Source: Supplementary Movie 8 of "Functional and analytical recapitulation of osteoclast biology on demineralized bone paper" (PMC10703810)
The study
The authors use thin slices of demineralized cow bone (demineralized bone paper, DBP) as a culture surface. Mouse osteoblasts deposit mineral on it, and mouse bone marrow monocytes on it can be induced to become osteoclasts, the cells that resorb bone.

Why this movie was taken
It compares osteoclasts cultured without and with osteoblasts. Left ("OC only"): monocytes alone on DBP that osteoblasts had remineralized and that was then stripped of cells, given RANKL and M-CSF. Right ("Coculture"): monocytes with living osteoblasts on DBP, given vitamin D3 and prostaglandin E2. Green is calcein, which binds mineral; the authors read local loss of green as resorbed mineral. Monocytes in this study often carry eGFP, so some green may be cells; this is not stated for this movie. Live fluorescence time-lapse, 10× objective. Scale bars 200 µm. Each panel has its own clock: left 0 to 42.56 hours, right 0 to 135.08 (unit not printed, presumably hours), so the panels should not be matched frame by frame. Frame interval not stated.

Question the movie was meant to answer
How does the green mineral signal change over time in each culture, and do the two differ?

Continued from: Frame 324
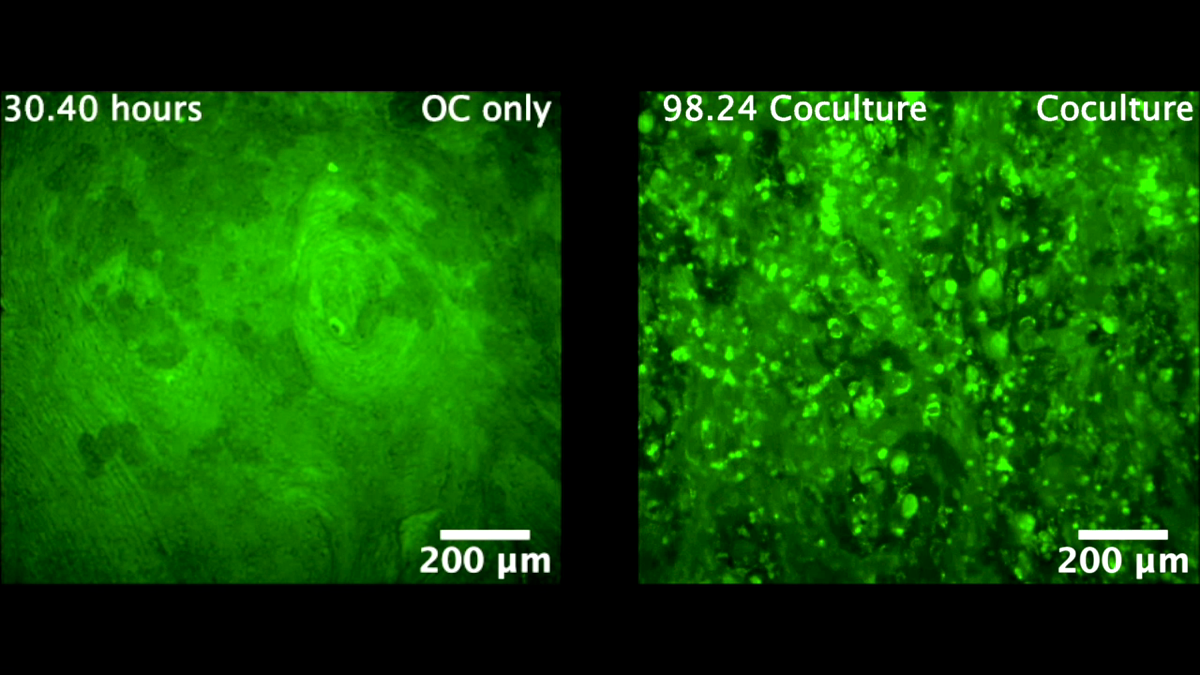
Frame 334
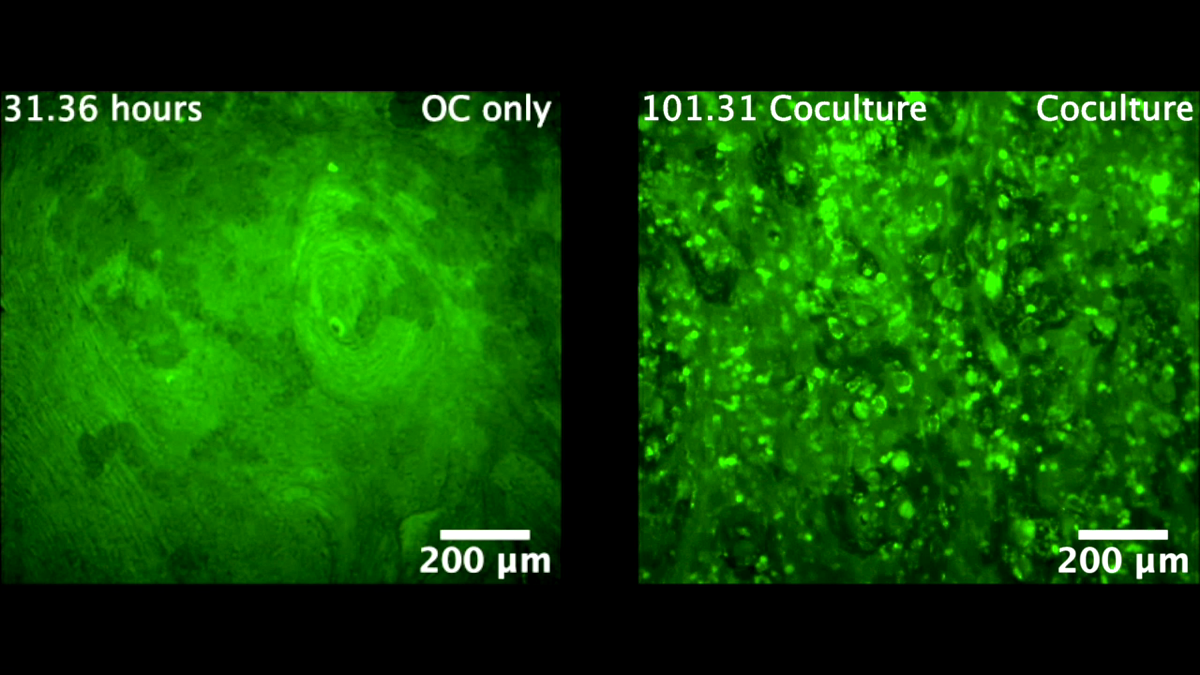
In the coculture, cells rearrange again within one step of about three hours. Parts of the low arc look paler as small cells cross it, but the band is still there, and the two compact bodies inside it remain in place, smaller and less distinct. A column of bright cells in the upper half loosens and dims, more like an aggregate than a fused cell. The smooth oval nearby becomes smaller and irregular, perhaps through retraction or fragmentation, though a focus shift may contribute.

The inner-edge trench shows as a smooth-edged dark track with a broader end, most clearly over its last 150–200 µm. Its middle and end are no darker than in the preceding steps, so this is the established resorption track seen through a thinner cover of cells, not new loss.

On the OC-only surface, osteoclasts make no clear advance over this hour.

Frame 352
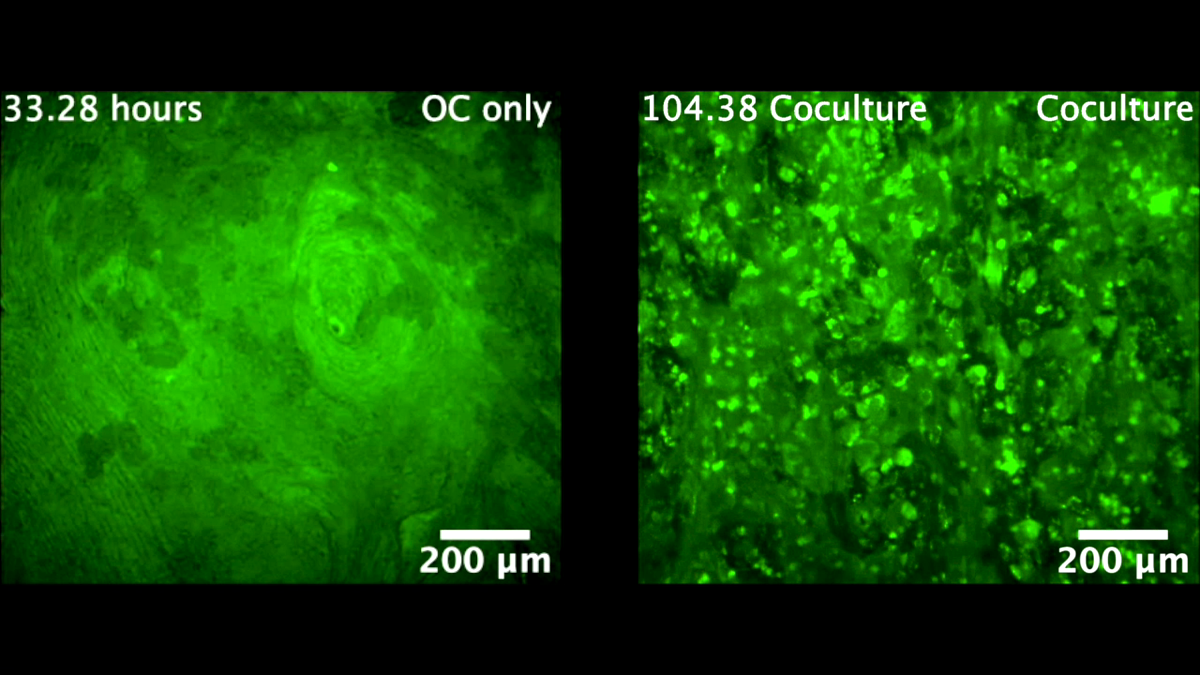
In the coculture, cells keep redistributing over a mineral layer whose gaps last longer than the cells around them. In one step of about three hours, the loose column of bright cells in the upper half breaks into separate clumps, further evidence that it was an aggregate. A broad, granular, roughly triangular body about 60 by 90 µm becomes distinct above the central gap. It could be a spread osteoclast, an osteoblast sheet or packed monocytes, since no nuclei are visible. Below the gap, two touching round cells give way to one larger outlined body; fusion is possible, but so is one cell sliding over the other.

The central gap and the inner-edge trench hold their darkness through this step even as cells come and go beside them. Their day-to-day outlines are therefore partly covering and uncovering, but the missing mineral beneath is stable: the central gap was intact mineral for about the first 55 hours.

On the OC-only surface, pit edges look slightly sharper, but osteoclasts make no clear advance over two hours and the central canal remains intact.

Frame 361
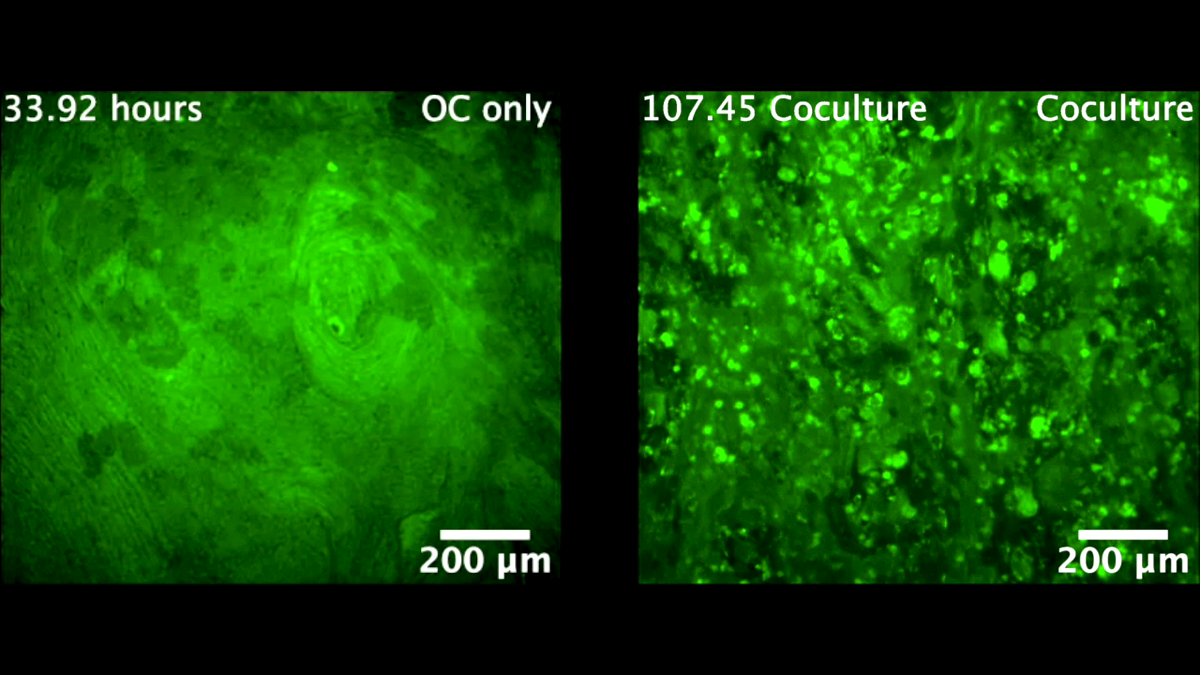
In the coculture, cells appear to be pulling on the layer around them. Within one step of about three hours, the granular triangular body above the central gap gives way to a compact body roughly 50–60 µm across, with streaks up to about 100 µm long fanning away from it. A contracting cell gathering matrix or stretched osteoblasts could make this pattern; retraction fibres or newly exposed strands are alternatives. Directly beneath it, the central gap stays dark along most of its length, so any pulling does not visibly open or close it.

The outlined body below the gap can no longer be followed, which weakens the possible fusion there. A smooth body about 45 by 65 µm appears nearer the outer side, and the irregular clump below it gives way to a brighter rounded body among smaller cells. Either could be a fused cell or an aggregate. Dark, granular areas are newly exposed nearby, but too abruptly to attribute to mineral loss alone.

On the OC-only surface, osteoclasts make no clear advance in about 0.6 hours.

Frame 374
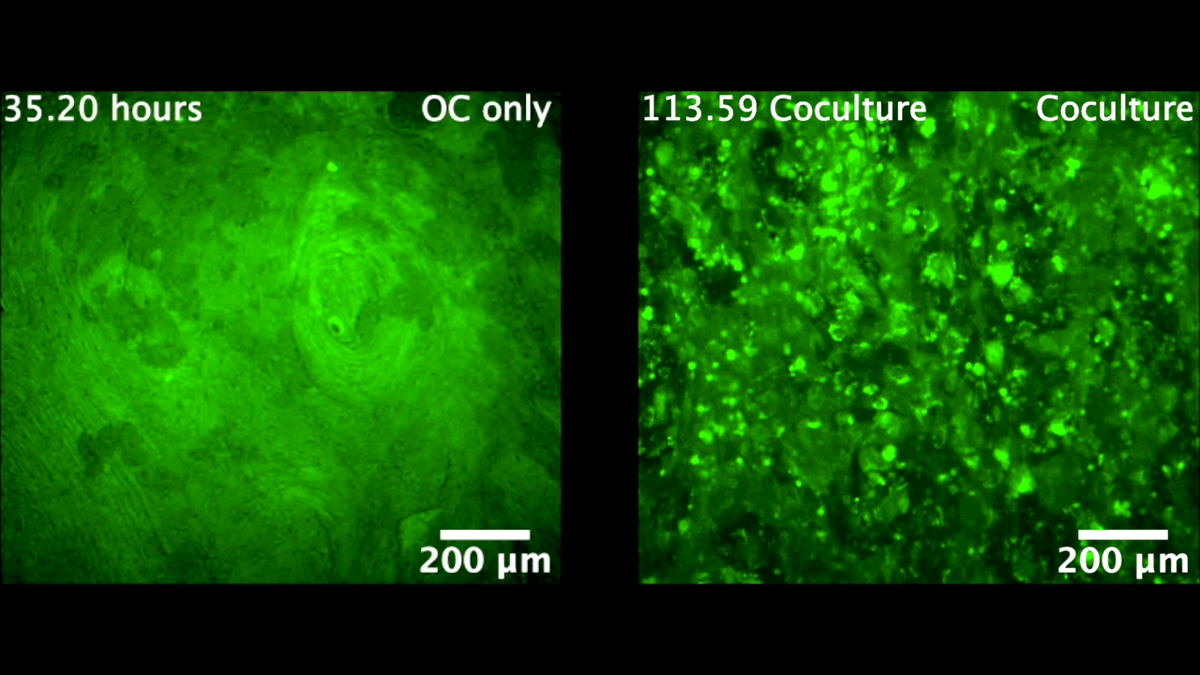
In the coculture, small cells may be joining above the outer side of the central gap. An elongated, granular body there gives way by 110.5 hours to a knot of small bright cells, and by 113.6 hours one rounded body with a scalloped rim, roughly 60–75 µm across, occupies about the same place. Monocyte fusion would look like this, but so would tight packing, and earlier clusters came apart. Its smooth, bright neighbour stays in place through both steps while its outline becomes uneven, making it one of the more durable large bodies here.

The contracting cell loses its fan of streaks by 110.5 hours, becomes a granular wedge, then a diffuse patch, so any pulling was brief, and the central gap below it stays dark throughout. The broad end of the inner-edge trench stands out as a ragged dark area lined by bright cells. It has been dark since about 77 hours, so this is an old track seen more clearly, not a new gap.

On the OC-only surface, osteoclasts make no clear advance over 1.3 hours; the slight brightening is general, and the central canal remains intact.

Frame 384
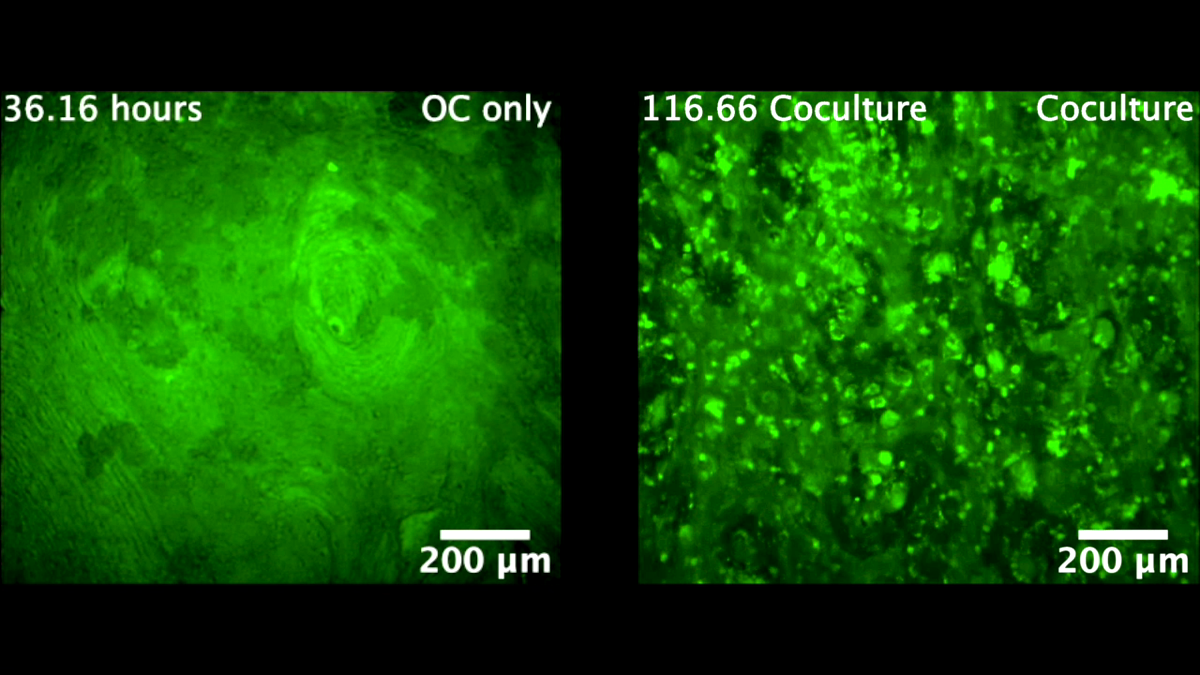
In the coculture, cells move back over part of the inner-edge trench. Within one step of about three hours, the row of bright cells lining its broad end breaks up, and small bodies and haze cover much of the track, leaving a smaller dark core. New mineral is an unlikely cause this fast. Near the centre, by contrast, intact mineral beside the upper cell column darkens along a narrow slit that reaches toward the central gap, which may be new resorption.

The scalloped body persists at about 60 µm, as does its bright neighbour. This mildly favours fusion over a loose cluster, but one step cannot settle it. Near the outer edge, a loose group becomes one very bright, irregular mass roughly 60–70 µm across, perhaps by aggregation. Below it, a rounded body shows a dark crescent along one side. This body lies over a deep dark opening, probably a vascular canal, that has been present since the start, so the crescent may be an uncovered part of that opening or a gap around a retracting cell.

On the OC-only surface, osteoclasts make no clear advance over this hour.

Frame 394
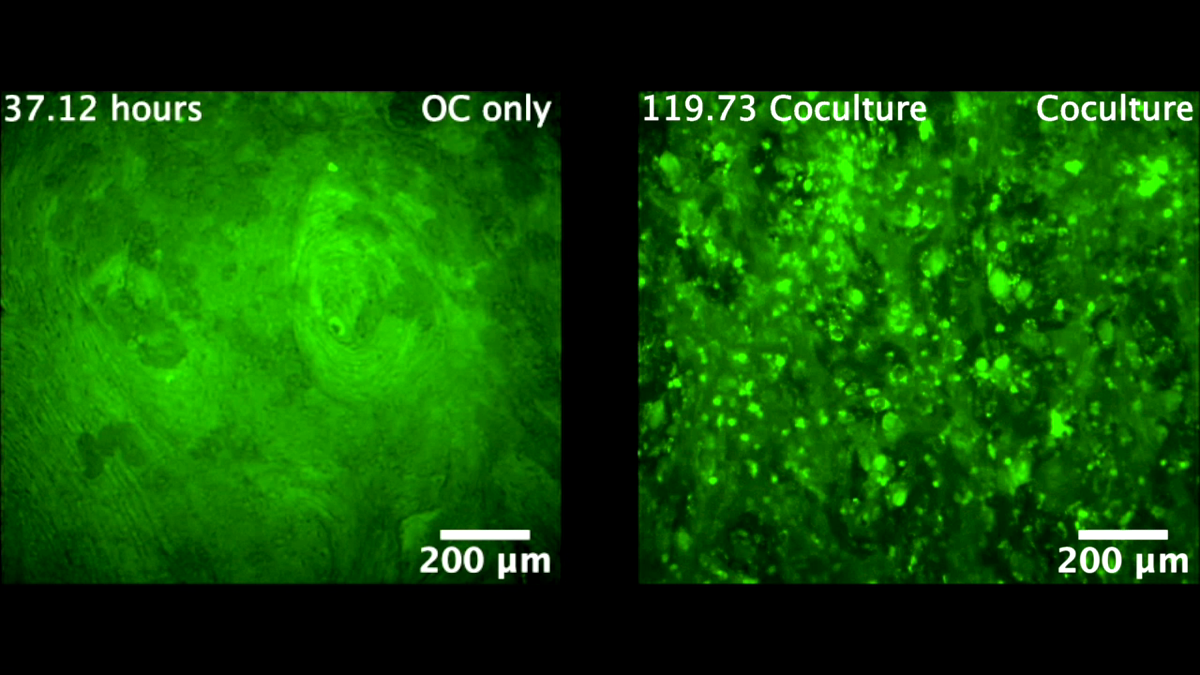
In the coculture, cells regroup again within one step of about three hours, and part of the inner-edge trench that had been covered reopens. The ragged gap at its end extends from its dark core back along a dark path as haze and small bodies clear from it. This is the reverse of the last step, so cells crossing a lasting lack of mineral explain it better than fresh resorption or refilling.

The possible fusion product loses its scalloped rim and becomes a smaller, smoother body about 40–50 µm across. A fused cell might contract like this, but an aggregate shedding cells fits equally well, so the case for fusion weakens. Its bright neighbour becomes a smooth oval. The very bright mass near the outer edge loosens into grains, as an aggregate would. The dark crescent beside the rounded body below it thins, and that body becomes smaller over the old opening, as a cell shifting over a canal would.

On the OC-only surface, osteoclasts make no clear advance over this hour.

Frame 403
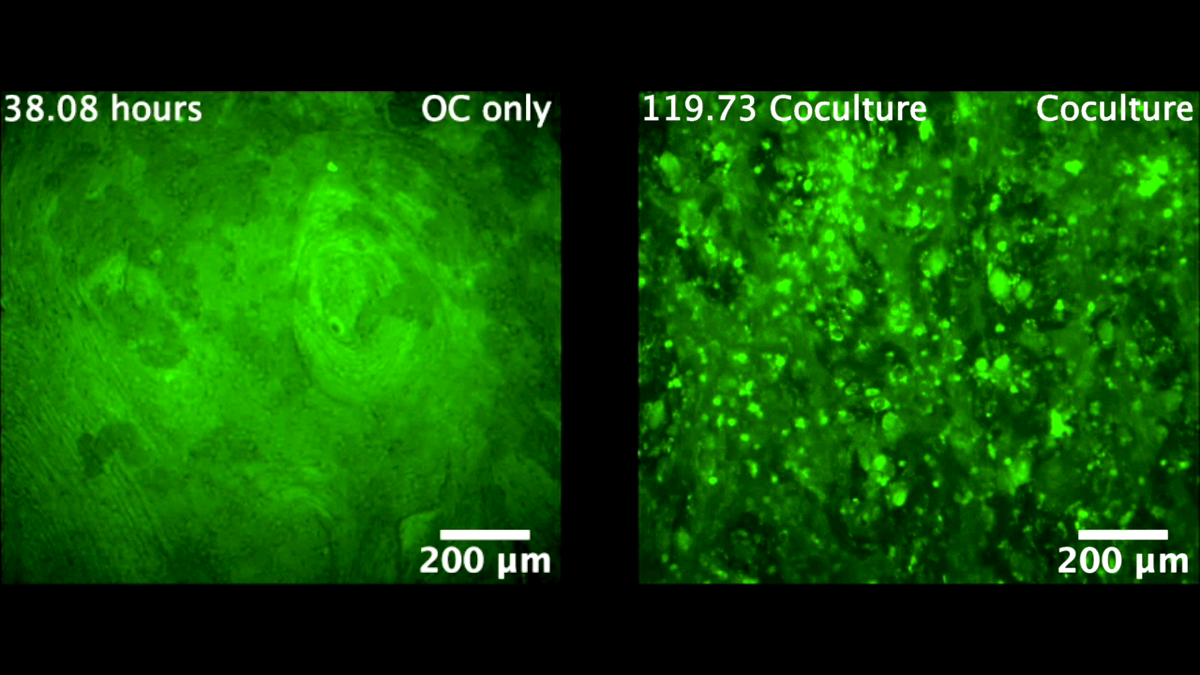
Osteoclasts on the OC-only surface make no clear advance over this hour. The narrow bridge of mineral above the older cluster's lower rounded pit and the remnant above it look softer, but their brightness relative to the surrounding mineral stays within the range it has kept since about 27 hours. A small change in focus explains the softer texture, so the last mineral between these pits is surviving rather than being thinned. Most of the original bright remnant had already been lost by about 27 hours, and what is left is stable. The osteon pit and its tongue hold their outline, and the central canal remains intact.

The coculture clock stays at 119.73 and its cells do not change, so this interval says nothing new about turnover there.

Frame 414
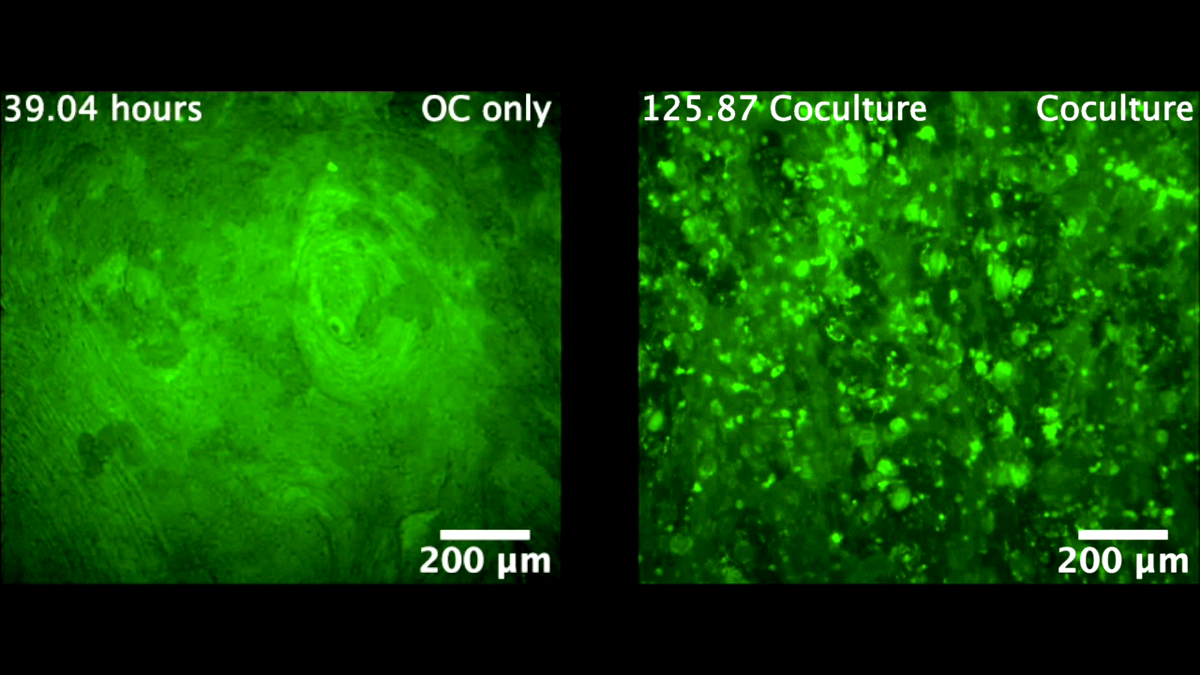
In the coculture, bodies of cell-cluster size keep forming and changing over about six hours, but one bright pair endures. The smooth oval and its smaller neighbour stay in place through both steps, becoming streaked and lobed. They could be fused cells or two tightly attached clumps, and two distinct lobes argue against complete fusion so far. Below them, scattered bright cells give way by 122.8 hours to one granular, rounded body about 60 µm across, which shrinks by 125.9 hours, more like temporary packing than maturation into a spread osteoclast. A beaded ring nearby sharpens, then becomes ragged. Near the outer edge, the loosened mass becomes a row of separate cells, confirming it was an aggregate.

The slit beside the upper cell column widens into a dark granular patch that nearly meets the central gap. This ground was bright mineral until about 100 hours and has darkened over several steps, so gradual resorption is plausible, with cells clearing away adding to the last change.

On the OC-only surface, osteoclasts make no clear advance, and the mineral remnant in the older cluster is still visible.

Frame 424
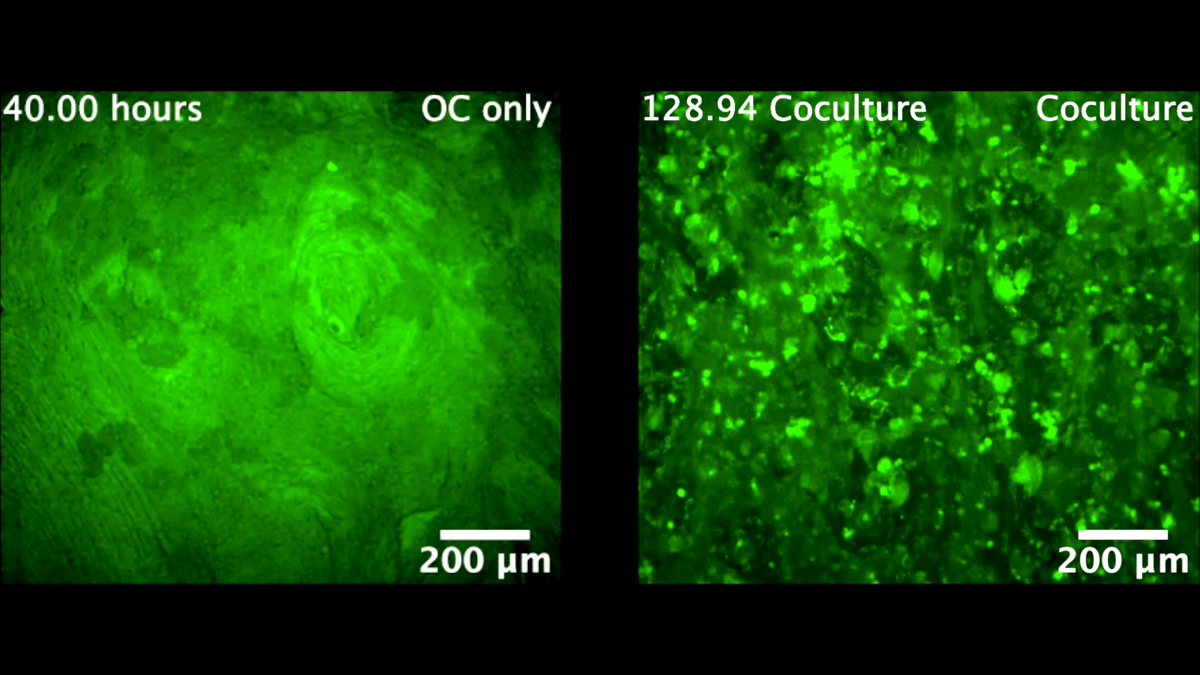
In the coculture, cells regroup into larger bodies within one step of about three hours, and two places now look more like possible fusion. Low in the field, separate rounded cells give way to one broad, granular body roughly 80–100 µm across, with small bright cells on or against it. It is large enough for an osteoclast, but it could equally be cells stacked together. The enduring bright pair closes into one compact, still lobed mass, by fusion or tighter overlap. Near the lower outer side, a granular cluster becomes a smoother rounded body about 65 µm across, while the separated row near the outer edge re-clumps, showing how readily cells reaggregate here.

The dark patch beside the upper cell column persists and lengthens. That makes a real lack of mineral somewhat more plausible, though cells clearing away could still have exposed it.

On the OC-only surface, osteoclasts make no clear advance over this hour, and the central canal remains intact.

